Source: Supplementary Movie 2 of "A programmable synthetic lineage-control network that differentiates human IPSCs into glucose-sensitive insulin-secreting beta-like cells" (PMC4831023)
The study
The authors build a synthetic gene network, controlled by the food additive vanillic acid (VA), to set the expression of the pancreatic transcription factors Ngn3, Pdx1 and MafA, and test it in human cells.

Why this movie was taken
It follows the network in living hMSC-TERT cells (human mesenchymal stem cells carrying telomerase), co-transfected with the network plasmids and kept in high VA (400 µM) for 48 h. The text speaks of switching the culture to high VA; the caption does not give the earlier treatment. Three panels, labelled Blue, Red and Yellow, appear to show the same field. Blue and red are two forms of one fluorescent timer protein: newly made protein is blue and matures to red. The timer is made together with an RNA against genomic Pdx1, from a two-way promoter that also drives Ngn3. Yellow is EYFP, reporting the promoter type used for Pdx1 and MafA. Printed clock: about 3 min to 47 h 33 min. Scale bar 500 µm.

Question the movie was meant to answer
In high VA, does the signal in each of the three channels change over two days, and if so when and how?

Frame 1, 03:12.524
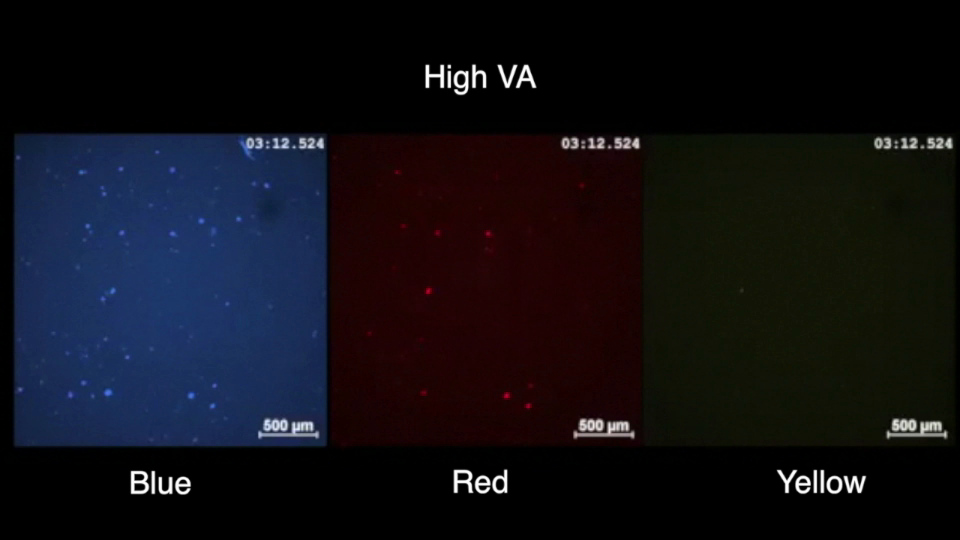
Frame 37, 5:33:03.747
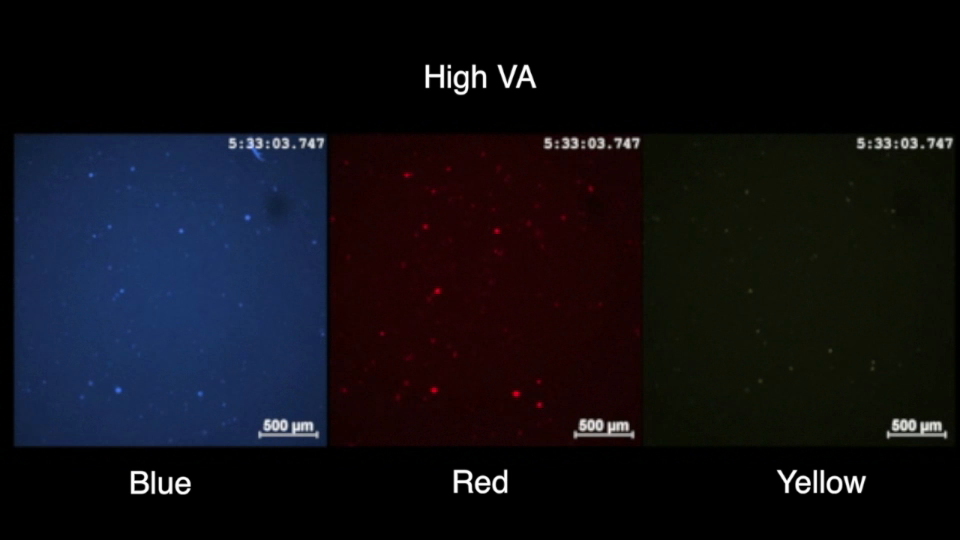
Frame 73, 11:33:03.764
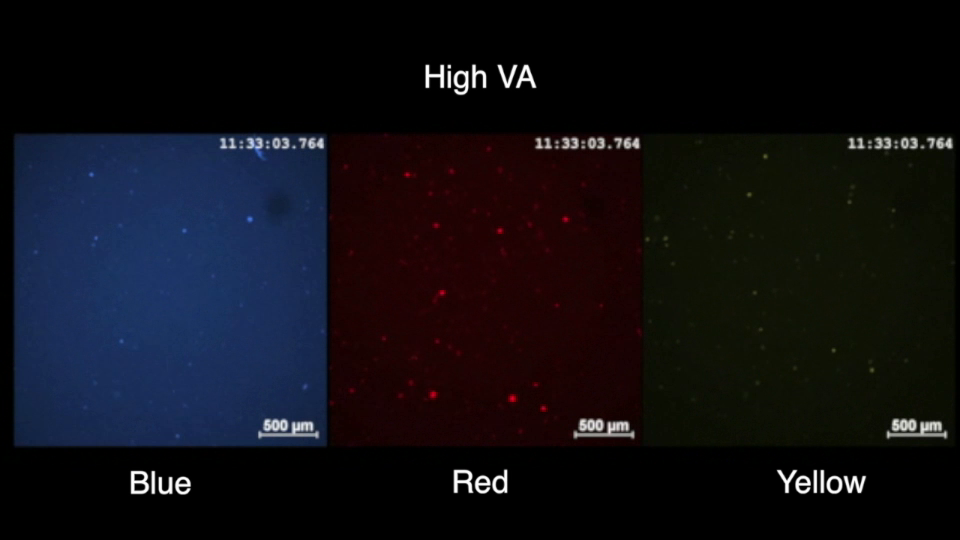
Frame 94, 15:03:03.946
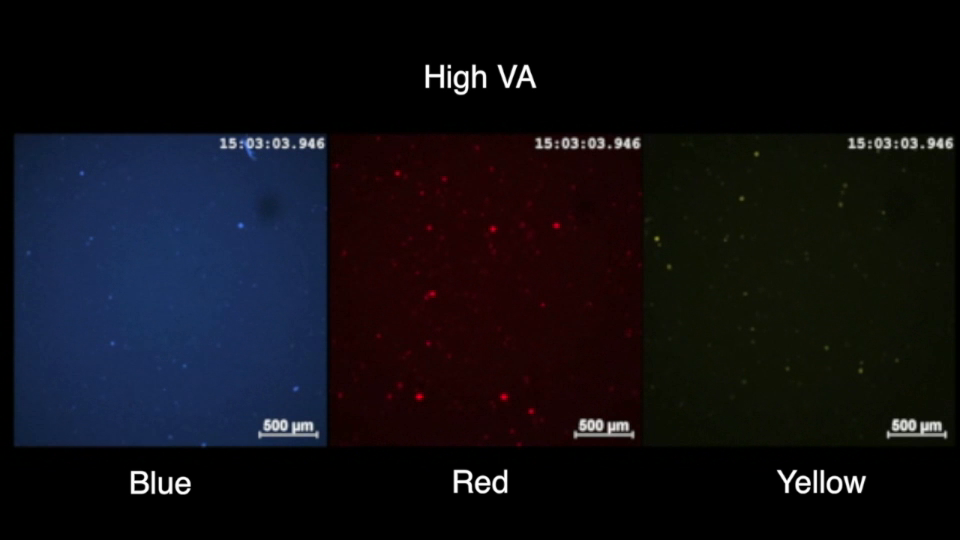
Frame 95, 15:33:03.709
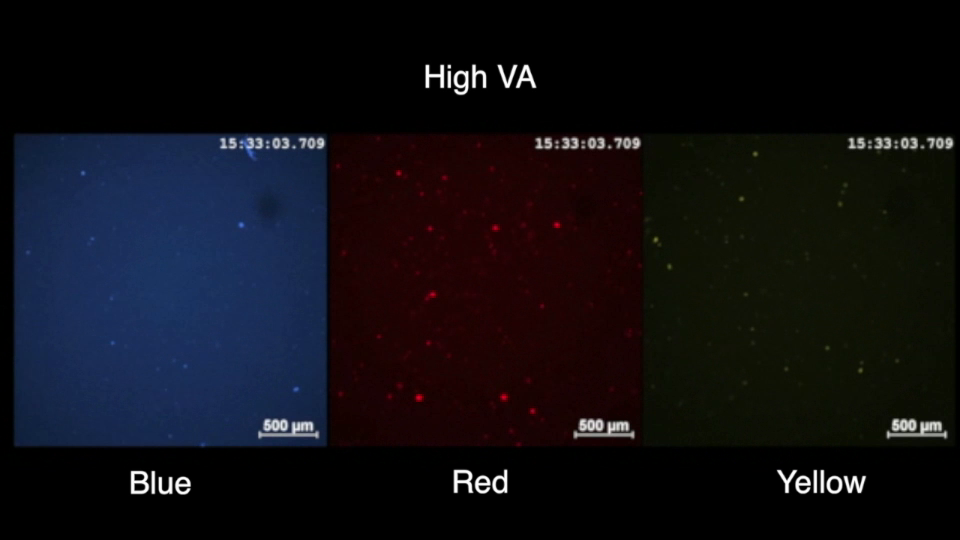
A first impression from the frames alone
The population switches branch, but mostly in different cells. Most EYFP cells lack strong mature timer, and most strong timer cells gain no visible EYFP, although old timer persists long enough to mark a cell's past. A cell passing from the Ngn3-type to the Pdx1/MafA-type branch should carry both. The pattern suggests that two subpopulations respond to different VA doses, or that plasmids were shared out unevenly. The lineage-like sequence seen in the average would then not occur in most single cells. Strong VanA1 or timer expression may also compete with the EYFP promoter for cAMP-driven transcription resources.

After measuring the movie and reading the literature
Two circuit colours: bright cells mostly differ
After a synthetic gene circuit was switched to its second stage, 76 of 99 tracked yellow cells never carried a strong red mark from the first stage, although weak red was common; uneven delivery of the separate DNA pieces is the likely but untested cause.

No cause can be tested in this movie: it has no plasmid marker, no count of all cells and no high-VA replicate. What can be tested is whether the two stages of the circuit light up the same cells.

The circuit should make each cell produce Ngn3 with a blue-to-red timer at medium vanillic acid (VA), then at high VA stop and switch on the promoter type used for Pdx1/MafA, reported by EYFP. The paper says all cells contain mature red timer after the switch and that the cells then turn yellow. Yellow cells should therefore be red.

For strong signals they mostly are not. Of 99 tracked yellow cells, 23 ever carried strong red; of 68 strong red cells, 14 ever gained clear yellow (control 5% each). Snapshots at 24 h agree: 8 of 42 and 8 of 67. The channels register, bright cells show no bleed-through, and red hardly declined over 18 h in followed tracks, so missing strong red is informative within the movie.

The separation is not complete. Weak red appears in 58 of 99 yellow tracks (control 22%) and faint yellow in 41 of 68 strong red tracks (control 18%). The colours coincide about ten times more often than random placement, and 45% of 56 early yellow cells had blue at the same place earlier (control 20%). Some cells therefore pass through both stages.

The first reader's refutation, a dim EYFP rise in most timer cells after blue falls, was run on the same cells. Yellow rose above control in only 4 of 29, 2 of 27 and 6 of 33, depending on the windows; one window gave a small significant median gain. The refutation fails, within the limits of a compressed 8-bit movie.

Uneven plasmid sharing is the likeliest cause. Timer needs a VanA1 plasmid that Methods give at 1:0.01 in these cells; its use in this movie is inferred. It explains yellow-only cells, not red-only ones. The weak EYFP promoter, about a tenth of PCRE output in bulk, may hide yellow in others. Different VA thresholds are less favoured, because the two bulk dose curves rise over similar doses; competition is disfavoured by the lack of a negative red-yellow relation.

Partial co-expression after co-transfection is known (PMC12297979). What is new is only the count here, which does not fit 'all cells'. It concerns hMSC-TERT reporter cells; in the hIPSC-derived cells, made with a 1:1:1:1 ratio, about 75% of VanA1-positive cells were insulin-positive.

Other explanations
(1) Detection limit, graded EYFP too weak to see (about 0.2, raised). For: the EYFP promoter type gave roughly a tenth of the PCRE output in a bulk assay (Supp. Fig. 7); 41 of 68 strong red tracks have faint yellow. Against: paired rise in only 4 of 29, 2 of 27 and 6 of 33 cells; other cells reach 40-90 in the same frames.
(2) Cells respond to different VA doses (about 0.12). For: the paper calls PCREm less VA-sensitive. Against: in Supp. Fig. 7 the two curves rise over similar doses, differing mainly in height (my reading); single-cell dose response cannot be tested here.
(3) Competition between VanA1/timer and EYFP for expression resources (about 0.05). For: shown for co-transfected genes. Against: red and yellow in strong red cells correlate +0.36 (8-12 h, p=0.014) and +0.12 (24-32 h, p=0.39). Shared dose could hide it.
(4) Bleed-through, misregistration, drift or loss of red (about 0.03): against; timer lost before the movie starts is not testable.

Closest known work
Nearest, PMC12297979 (opened, passages): up to four fluorescent plasmids co-transfected in A549 cells. Same: many cells express only some plasmids, yet with electroporation co-expression exceeds the independent model. Differs: constitutive reporters, flow cytometry, no sequence of stages. Left as new: only the count in this VA network's own movie, and that it does not fit 'all cells'.
PMC4814922 (opened, passages): input plasmid ratio sets the share of single and double expressers. Differs: two constitutive reporters.
PMC7492461 (opened, passages): resource competition between co-transfected genes; bears on rival 3.
PMC8257781 and PMC8099865: seen only as search openings, not opened.
PMC4831023: source, opened. Searches found no cell-by-cell re-analysis of this network.

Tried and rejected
Bleed-through, misregistration and stage jumps as the cause. Complete separation of the colours: rejected, weak red in 58 of 99 yellow tracks and overlap about 10x random placement. First tracking broke at the 12.5 h shift; replaced by a check. My impression that both movies show the same field did not beat a mirrored control (0.109 v 0.103; 0.123 v 0.106) and is not used. Checks gave no data.

